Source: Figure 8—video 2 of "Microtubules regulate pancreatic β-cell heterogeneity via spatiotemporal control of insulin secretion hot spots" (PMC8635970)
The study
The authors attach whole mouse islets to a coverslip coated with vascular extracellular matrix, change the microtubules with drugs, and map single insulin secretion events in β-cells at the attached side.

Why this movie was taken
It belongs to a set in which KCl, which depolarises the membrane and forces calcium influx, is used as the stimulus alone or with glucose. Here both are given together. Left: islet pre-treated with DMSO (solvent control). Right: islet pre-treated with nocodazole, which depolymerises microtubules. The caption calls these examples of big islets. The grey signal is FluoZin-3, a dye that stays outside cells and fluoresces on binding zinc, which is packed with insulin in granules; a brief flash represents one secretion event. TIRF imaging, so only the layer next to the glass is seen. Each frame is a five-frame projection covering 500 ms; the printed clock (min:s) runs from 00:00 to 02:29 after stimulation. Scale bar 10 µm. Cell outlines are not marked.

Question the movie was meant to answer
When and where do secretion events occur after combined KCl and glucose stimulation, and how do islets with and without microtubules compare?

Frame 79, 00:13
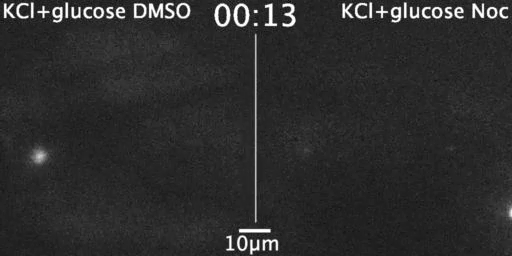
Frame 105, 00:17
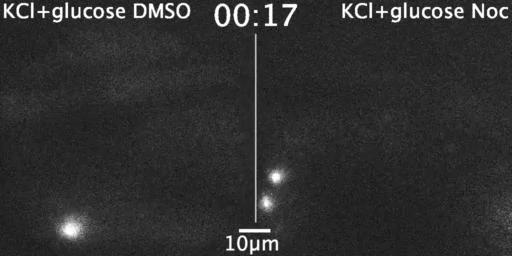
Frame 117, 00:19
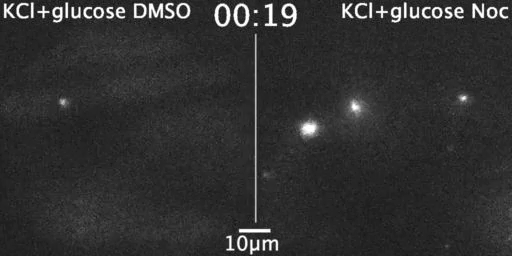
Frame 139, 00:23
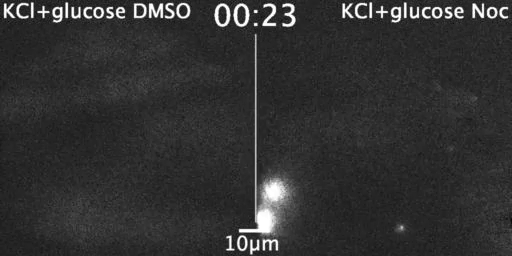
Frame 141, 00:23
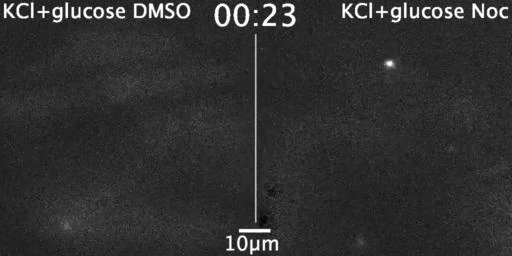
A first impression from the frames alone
A persistent zinc point at the surface flares repeatedly and returns to the same dim level. Seen: a dim FluoZin-3 spot stays in one place from the first seconds of release to 02:29. It brightens at 00:34, 00:41, 01:14-01:15, 01:36-01:37 and 02:17, twice with no neighbouring burst, and then falls back to its dim level. Ordinary flashes vanish within one or two 500 ms windows. Inference: zinc is supplied continuously at one point, for example through a narrow or flickering fusion pore, by a retained granule core dissolving slowly, or at a fusion site fed by small frequent fusions. A stable baseline for over two minutes is hard to explain with one granule's content unless the pore is very restrictive. A bright particle that binds zinc released nearby is the main dull alternative, but the isolated flares argue against it. It is seen in one islet only, so a link to microtubule loss is unproven.

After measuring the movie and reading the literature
Steady dim zinc point reflects image subtraction, not leakage
In one islet, a dim point that seems to leak zinc for over two minutes is best explained as a fixed bright feature, visible before any detected release, which looks steady because the movie shows frame-to-frame differences; its flares are partly tied to neighbouring releases, and at least two episodes look like ordinary secretion.

The reader saw a zinc signal that never goes out at one point under a nocodazole-treated islet and proposed a granule or fusion site leaking for two minutes. The point is real: it is the only compact static feature in the movie, 19.5 noise SD above its surroundings, and stays in place to the end. It is one spot in one islet.

The decisive tests, raw frames before dye and zinc chelation, cannot be made from this file. The processing, however, changes what the point means. The authors subtract each image from the previous one and keep the brightest of five differences. A steady glow disappears. Noise remains, and noise grows with brightness, so an inert bright object appears as a steady dim spot. The spot's pixel noise lies on the same line as the rest of the islet, and a simulated inert object three times brighter than its surroundings reproduces it. A steady supply of zinc would look similar, so this alone does not decide.

Three further results argue against such a supply. The point is visible in the first three seconds, before the first detected flash at 5.3 s. Its estimated brightness stays near three times its surroundings (central values 2.4 to 4.2) while those brighten six- to eightfold. And 15 of 16 repeat-release sites in the panel have no static glow.

Of 13 flares detected at the point, six share their window with a neighbouring event, two follow one by one window, two weak ones by two windows, and three have none nearby. The three form two episodes, at 74-75 s and 137 s, and match ordinary flashes in size. Normal secretion there is the simplest reading, by inference, and hot spots are the paper's own subject.

When a single neighbour released, the point rose beyond all quiet windows in 10 of 13 cases, as expected if it amplifies passing zinc. Against this, three cases showed no clear gain, the spot is noisier than controls, same-window neighbours are not clearly more frequent than chance, and simultaneous release at the point was not separated from amplification. Aperture noise slightly above the line leaves a little room for real flicker.

Static dots without detected flares occur in low-glucose panels of 2 of 5 other movies, one DMSO and one nocodazole. Nothing links the point to microtubule loss, and its physical nature is untested. The paper's Fig 8 and supplement plot flashes and clusters only, and its one-frame rule excludes the point.

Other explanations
1. Ordinary hot-spot secretion for the isolated flares (about 75% for those; compatible with the best explanation). For: 3 of 13 detections (two episodes) without recent neighbours, normal flash size. Against: two episodes alone do not meet the authors' rule of 3 events within 1.5 µm, unless neighbour-associated flares also count. 
2. Continuous zinc supply from a restricted pore, dissolving core or small frequent fusions (about 8%). For: a steady supply would also look static here; slight excess aperture noise. Against: visible before the first detected flash; brightness follows the background; 15 of 16 repeat-release sites lack it. Undetected earlier release cannot be excluded.
3. Hot pixel, drift, focus or codec artefact (below 5%). Against: several pixels wide and fixed throughout.
4. Link to microtubule loss: untestable with one spot in one islet; a static dot also occurs in a DMSO low-glucose panel.

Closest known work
Nearest: PMC8635970 (source, opened): same repeated flashes at hot spots; it does not mention a persistent point in the passages read. PMC10250740 (opened): review of insulin secretion hot spots; same repeated release, no mention of zinc or FluoZin. PMC6557626 (opened): restricted fusion pores in beta cells and INS-1 cells with NPY cargo; same proposed mechanism, different probe. PMC7985533 (listing only): ZIMIR zinc imaging of islets in vivo. PMC11795275 (listing only): compound exocytosis in human beta cells by tPA-GFP. Left as new: nothing biological; only the note that difference-and-maximum processing can make a static bright feature look like a steady zinc source.

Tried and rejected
My first version said most flares coincide with or closely follow neighbours and called four isolated; the classification in a check replaced this with 6, 2, 2 and 3 of 13. A linear contrast-background fit gave r=0.61, late correlation 0.08, and a zero point of 13 that disagrees with the noise line. Spatial noise correlation did not separate the spot from controls (lag 1: 0.60 against 0.57). A shared fixed optical defect stays undecided: the two Fig 2 low-glucose dots lie within 5 px of each other, but this spot is elsewhere in its panel and crops are unknown. Flares in those dots were searched in every eighth file frame only, with a high noise SD (5.8-9.2), so weak or brief ones could be missed.

